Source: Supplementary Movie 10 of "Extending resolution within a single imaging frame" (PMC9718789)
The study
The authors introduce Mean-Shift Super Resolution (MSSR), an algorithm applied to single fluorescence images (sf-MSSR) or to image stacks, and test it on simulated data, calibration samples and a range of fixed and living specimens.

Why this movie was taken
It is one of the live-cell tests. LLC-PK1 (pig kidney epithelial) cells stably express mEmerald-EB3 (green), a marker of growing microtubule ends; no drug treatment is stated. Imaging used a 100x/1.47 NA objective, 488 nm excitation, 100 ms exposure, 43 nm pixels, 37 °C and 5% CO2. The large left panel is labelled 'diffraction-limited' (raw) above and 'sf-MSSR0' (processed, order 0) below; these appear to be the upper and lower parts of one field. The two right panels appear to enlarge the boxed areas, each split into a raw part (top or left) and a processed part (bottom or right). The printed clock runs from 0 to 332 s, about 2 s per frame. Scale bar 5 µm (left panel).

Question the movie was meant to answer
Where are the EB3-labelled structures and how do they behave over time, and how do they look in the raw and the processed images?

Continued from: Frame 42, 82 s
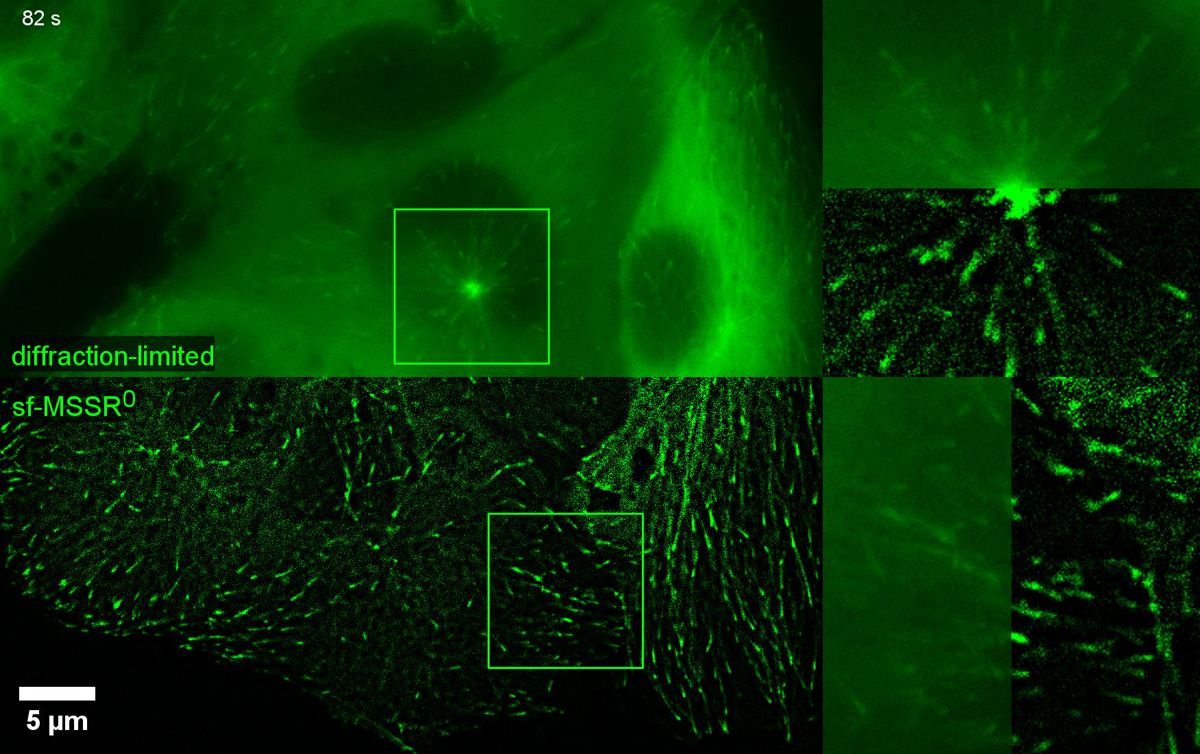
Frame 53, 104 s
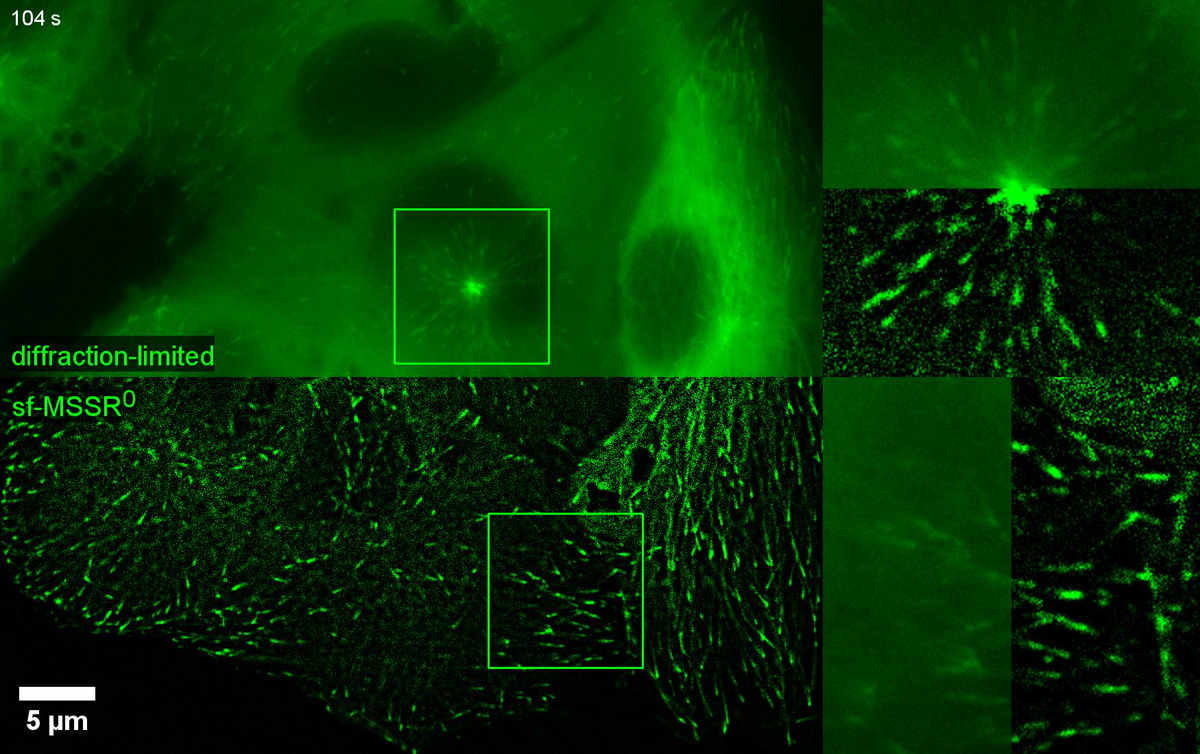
The centrosomal array keeps renewing its growing ends, now unevenly. Directly below the centrosome, EB3 fills a streak of about 2.5 µm, which breaks into separate comets within roughly 6 s. This third cycle strengthens the reading of successive ends on aligned microtubules. By 104 s, compact comets crowd the flank facing away from the elongated neighbour, while the flank facing it holds only a few faint ones. As the imbalance has shifted before, chance clustering of nucleation or regrowth, or ends moving out of focus, remains more likely than lasting polarity.

Near the neighbour, one end grows obliquely across the prevailing tracks. It advances about 1–1.5 µm in 12 s (roughly 5–8 µm/min), then looks kinked close to the border, perhaps deflected by it or overlapping another comet. Farther from the border, several ends appear in turn along one bent path, suggesting that existing microtubules or other cytoskeletal structures guide them. The boundary signal and the neighbour's long tracks persist.

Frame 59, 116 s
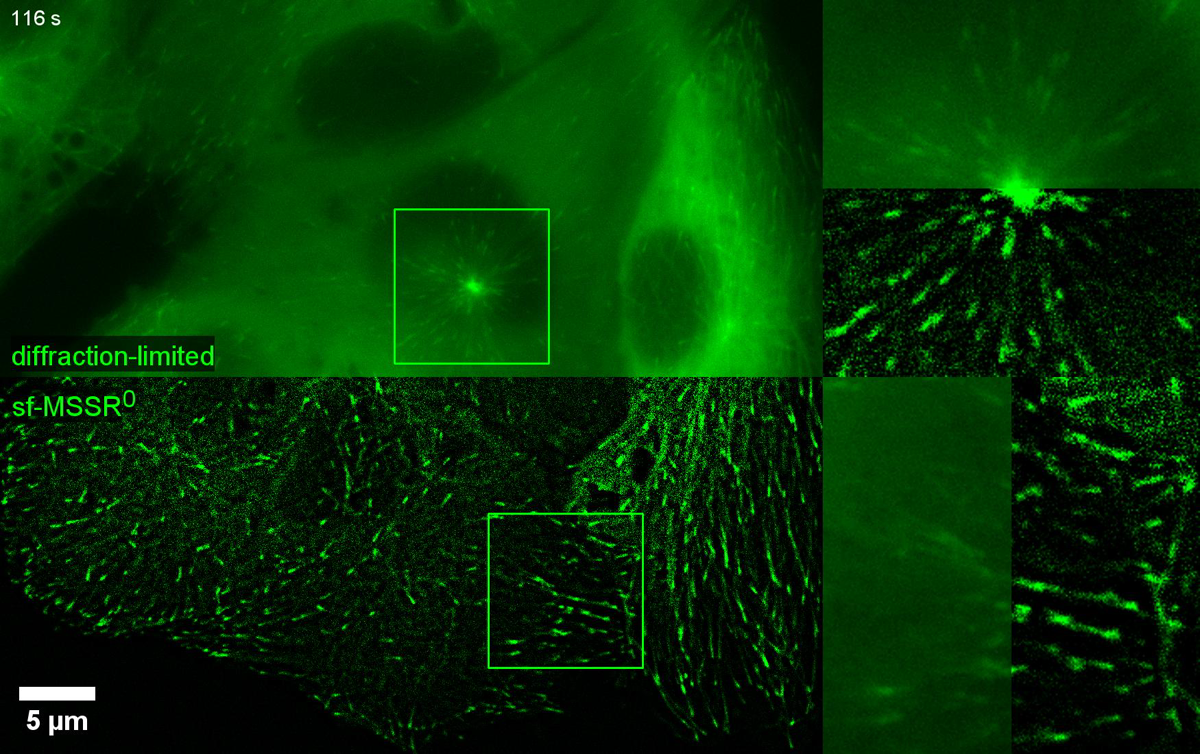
The centrosome keeps launching and extending microtubules, and a fourth streak forms and breaks up beneath it. Here two diverging radial lines fill with EB3 from about 108 to 114 s. The leading end of one advances roughly 1 µm in 6 s (about 10 µm/min), while the other line reaches about 3 µm long. By 116 s both have thinned, and a fresh compact comet is moving out behind the first, as expected if successive ends reuse aligned tracks. A bright comet on the flank away from the neighbour advances about 1.1 µm in 12 s (5–6 µm/min), keeping its direction. The flank facing the neighbour stays sparse, so the imbalance has not yet reversed, though focus or chance remains enough to explain it.

Toward the neighbour, ends are extending along nearly parallel tracks, some as strings of comets. The kinked signal at the border resolves into separate short comets, favouring overlap over deflection. The boundary signal persists but changes shape, suggesting that its ends are also turning over.

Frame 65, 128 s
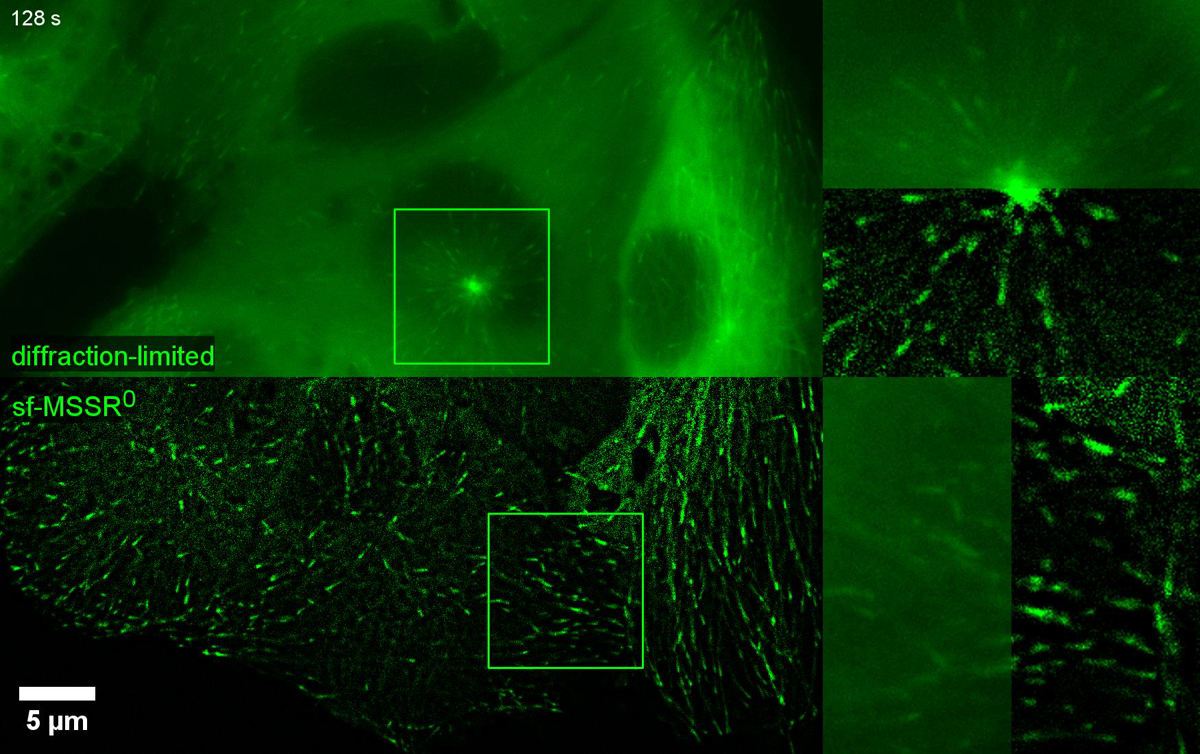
The tracks beneath the centrosome keep being reused by successive ends. One bright streak there advances about 0.6 µm over 6 s (roughly 6 µm/min) until it leaves the enlarged area. Behind it, another end appears on a neighbouring line, and by 128 s its leading edge has gained about 0.5 µm in 4 s (7–8 µm/min). It probably reflects new nucleation or regrowth at the centrosome.

The earlier imbalance now eases. Comets thin out on the flank away from the elongated neighbour, while a few appear on the flank facing it. The clearest of these advances only about 0.3 µm in 6 s (roughly 3 µm/min) yet keeps its EB3, so slow growth can still maintain a comet. This again favours chance variation or focus over lasting polarity.

Toward the neighbour, the long parallel strings break into shorter, separate comets, as expected if several ends followed aligned tracks and older lattice then lost EB3. The boundary signal persists but is redistributed, supporting turnover there.

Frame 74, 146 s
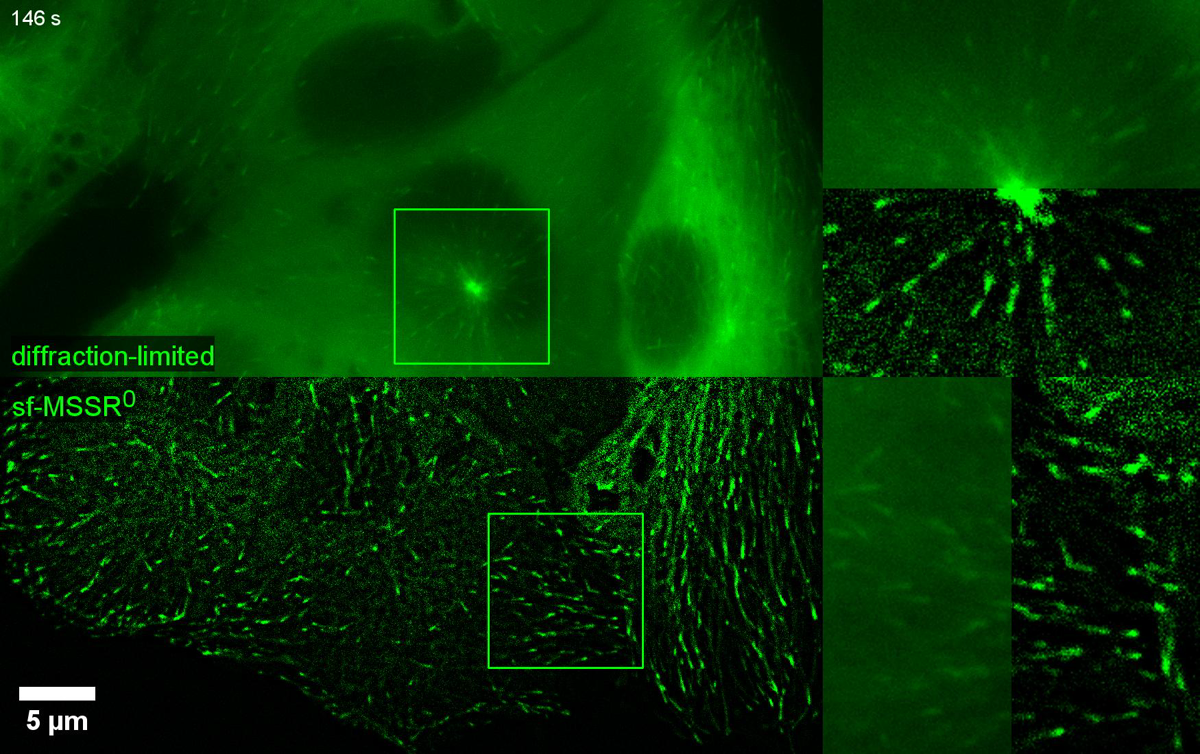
Growing ends are again distributed on both sides of the centrosome, so the earlier imbalance has largely reversed; this supports chance variation or focus over lasting polarity. On the flank facing the elongated neighbour, several comets now stand clear of the centrosome. One that appears to be a single end throughout advances about 1 µm in 18 s (3–4 µm/min), showing that slow growth can last without a pause. Below the centrosome, a comet gains roughly 0.9 µm in the last 6 s (about 9 µm/min), beside a line that fills with EB3 along 2.5 µm and partly breaks up, another round of aligned growth.

Near the border, one short streak just inside the neighbour's margin creeps about 0.7–1 µm in 18 s against the prevailing direction. It probably belongs to a neighbour microtubule growing toward its own edge. Other ends still approach from the cell across the border, several strung along one line, so comets from both cells probably mingle here. The boundary signal persists.

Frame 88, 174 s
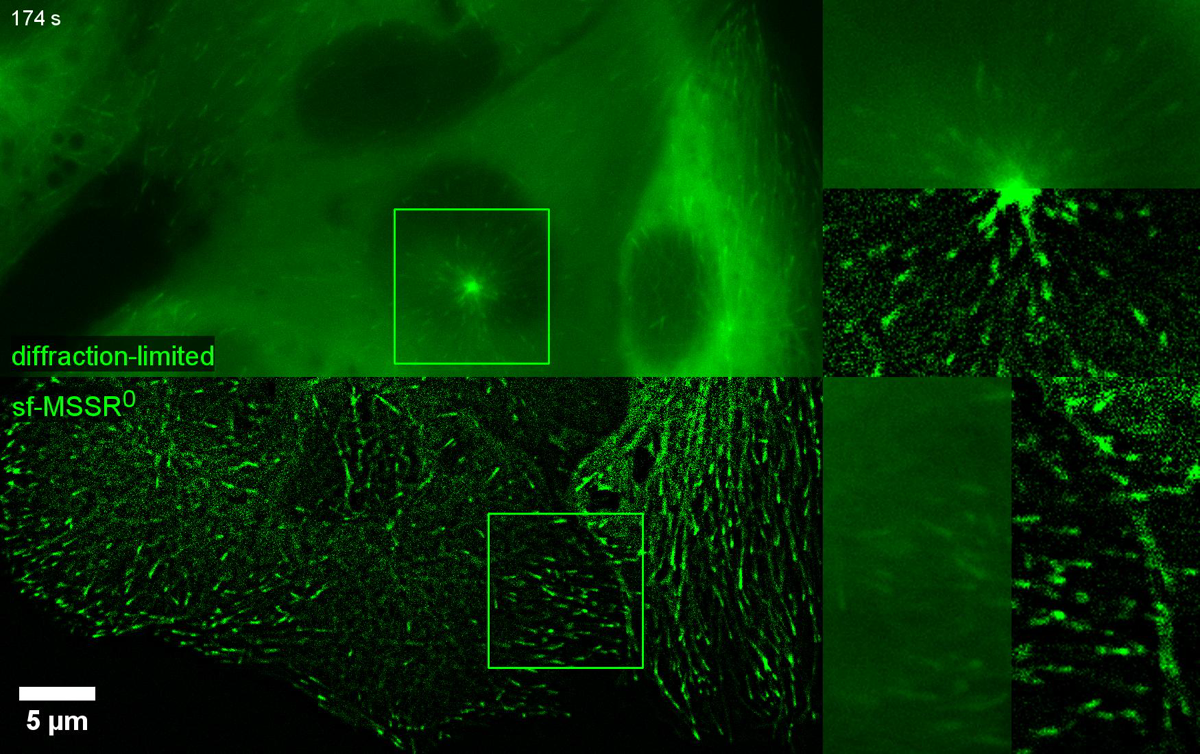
The centrosomal array is still in steady turnover, and two ends facing the elongated neighbour show sustained growth. Starting side by side, they advance about 0.9 µm in 10 s and 1.2 µm in 14 s (both 5–6 µm/min) on slightly diverging paths. They stay compact throughout, as expected if lattice addition and maturation remain balanced. Below the centrosome, EB3 builds into another streak by 156 s and then spreads outward as a fainter, broken line, consistent with successive ends on aligned microtubules. By 174 s fresh short streaks crowd the opposite flank at the centrosome, probably new nucleation or regrowth.

Toward the neighbour, comets still approach along parallel tracks. Along the border, ends grow toward the neighbour's tapering end: one gains about 1 µm by 157 s, while closer to the neighbour's body a streak extends about 0.8 µm from 154 to 166 s (4 µm/min). The line they form is long and grainy and keeps its place, as expected if ends follow one another along one track, probably the neighbour's outermost microtubules. Soluble EB3 at an overlapping cell margin, sharpened by processing, may add to it.

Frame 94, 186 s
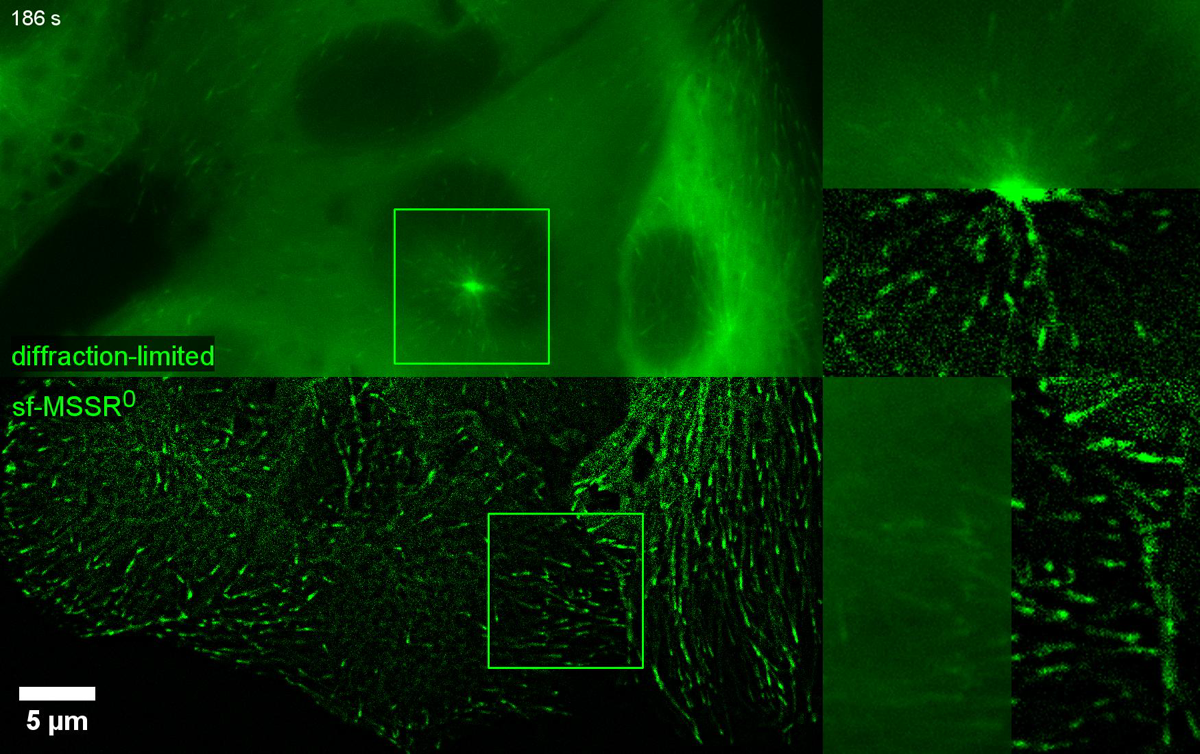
Successive ends grow again along the aligned tracks below the centrosome, forming the longest streak yet. Its leading edge gains about 1 µm by 180–182 s (8–9 µm/min) and reaches roughly 4 µm from the centrosome, then hardly advances as the streak thins and leaves a compact spot at its far end. That fits the leading end slowing while older lattice behind it loses EB3. The short streaks crowding the centrosome at 174 s have largely cleared by 180 s, with separate comets farther out, as expected if those newly nucleated or regrowing ends moved away. At 186 s the raw image shows EB3 extending sideways from the focus, suggesting another round there.

At the border, one comet advances steadily by about 1.1 µm in 12 s (5–6 µm/min), and its path fills into a streak of about 2.5 µm pointing into the neighbour's territory. More ends probably joined it, perhaps where the cells overlap. The border line stays in place while another end grows along it at about 4 µm/min. A bright spot on the line hardly moves for several seconds, perhaps where a comet crosses it.

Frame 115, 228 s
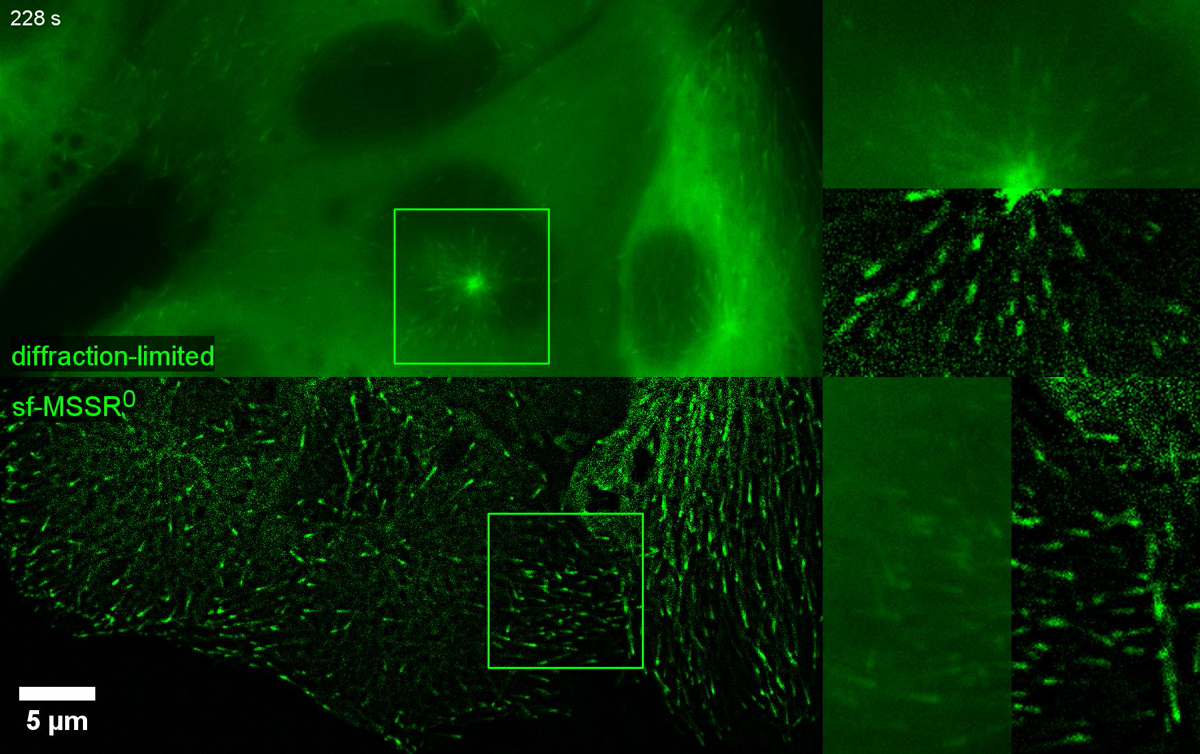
The centrosomal array keeps renewing itself, and aligned growth now appears on the flank facing away from the elongated neighbour. A bright comet there advances about 0.9 µm from 200 to 208 s (6–7 µm/min) while EB3 fills the path behind it, making a streak of 2.5–3 µm. By 214 s separate comets occupy that sector, and by 228 s several are strung along diverging lines. Successive growth on aligned microtubules is therefore not confined to the tracks below the centrosome. There, the bright far spot gains roughly 0.4 µm by 192 s, suggesting that its end slowed rather than stopped, and the streak then gives way to compact comets.

At the border, the streak pointing into the neighbour's territory clears from its rear by 208 s, leaving EB3 at its far end. This fits ends moving on while older lattice loses EB3. Short comets recur there, but the streak is gone by 228 s. Along the border line, one end advances nearly 3 µm from about 204 to 228 s (6–7 µm/min) toward the neighbour's tapering end and leaves a trail of EB3. The line thus holds its position as a track while growing ends pass along it.

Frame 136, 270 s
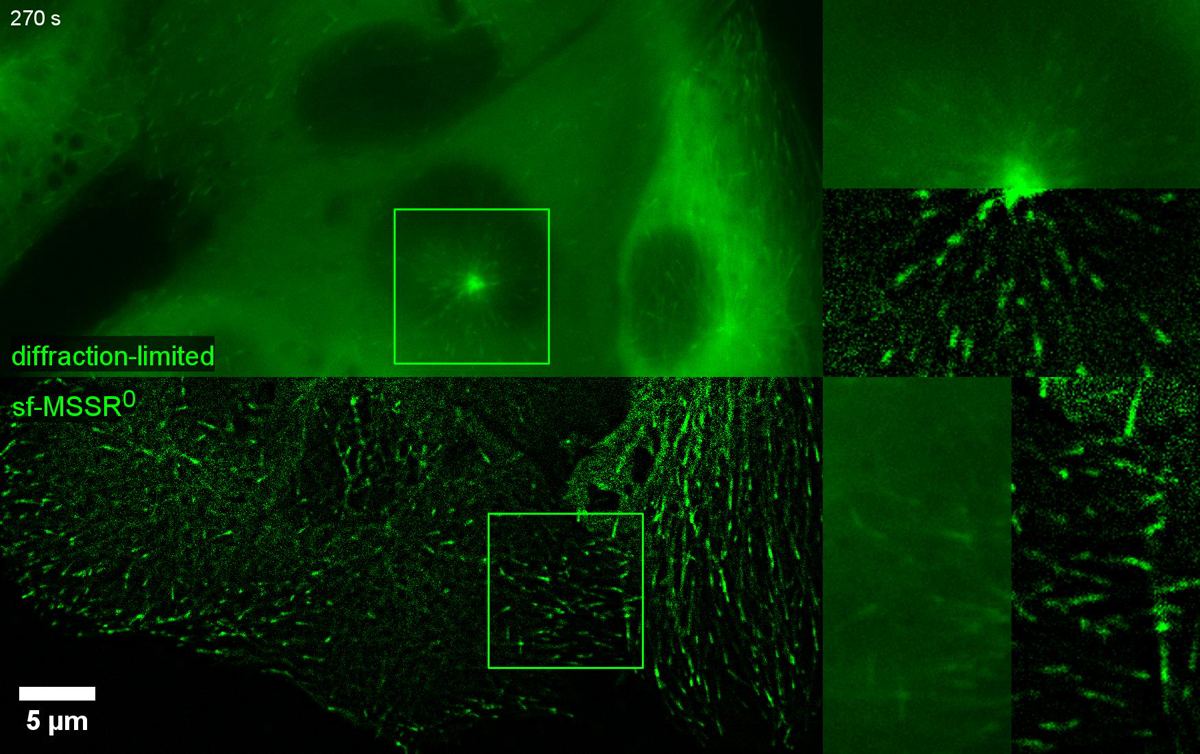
Successive growth on aligned microtubules now appears on the flank facing the elongated neighbour, so this behaviour is not tied to one sector of the centrosome. From 228 to 242 s, a leading end there advances about 2.4 µm (near 10 µm/min, if it is one end throughout) and trails a thin streak, as expected when young EB3-binding lattice forms quickly. By 248 s its advance has slowed to roughly 6 µm/min, and another comet follows on the same line. On the opposite flank, EB3 fills a broken line by 264 s, which reaches about 4 µm at 270 s, probably another burst of nucleation or regrowth along shared tracks.

Near the border, a streak enters the neighbour's margin at about 256 s and gains about 1 µm from 258 to 270 s (5 µm/min). It runs along the neighbour's long axis, across the path of the approaching comets, so it is probably the neighbour's own microtubule. An end also moves along the border line by about 2.7 µm from 228 to 270 s (near 4 µm/min), in the same direction, and another follows from about 255 s. The line breaks into segments as they pass yet stays roughly in place.

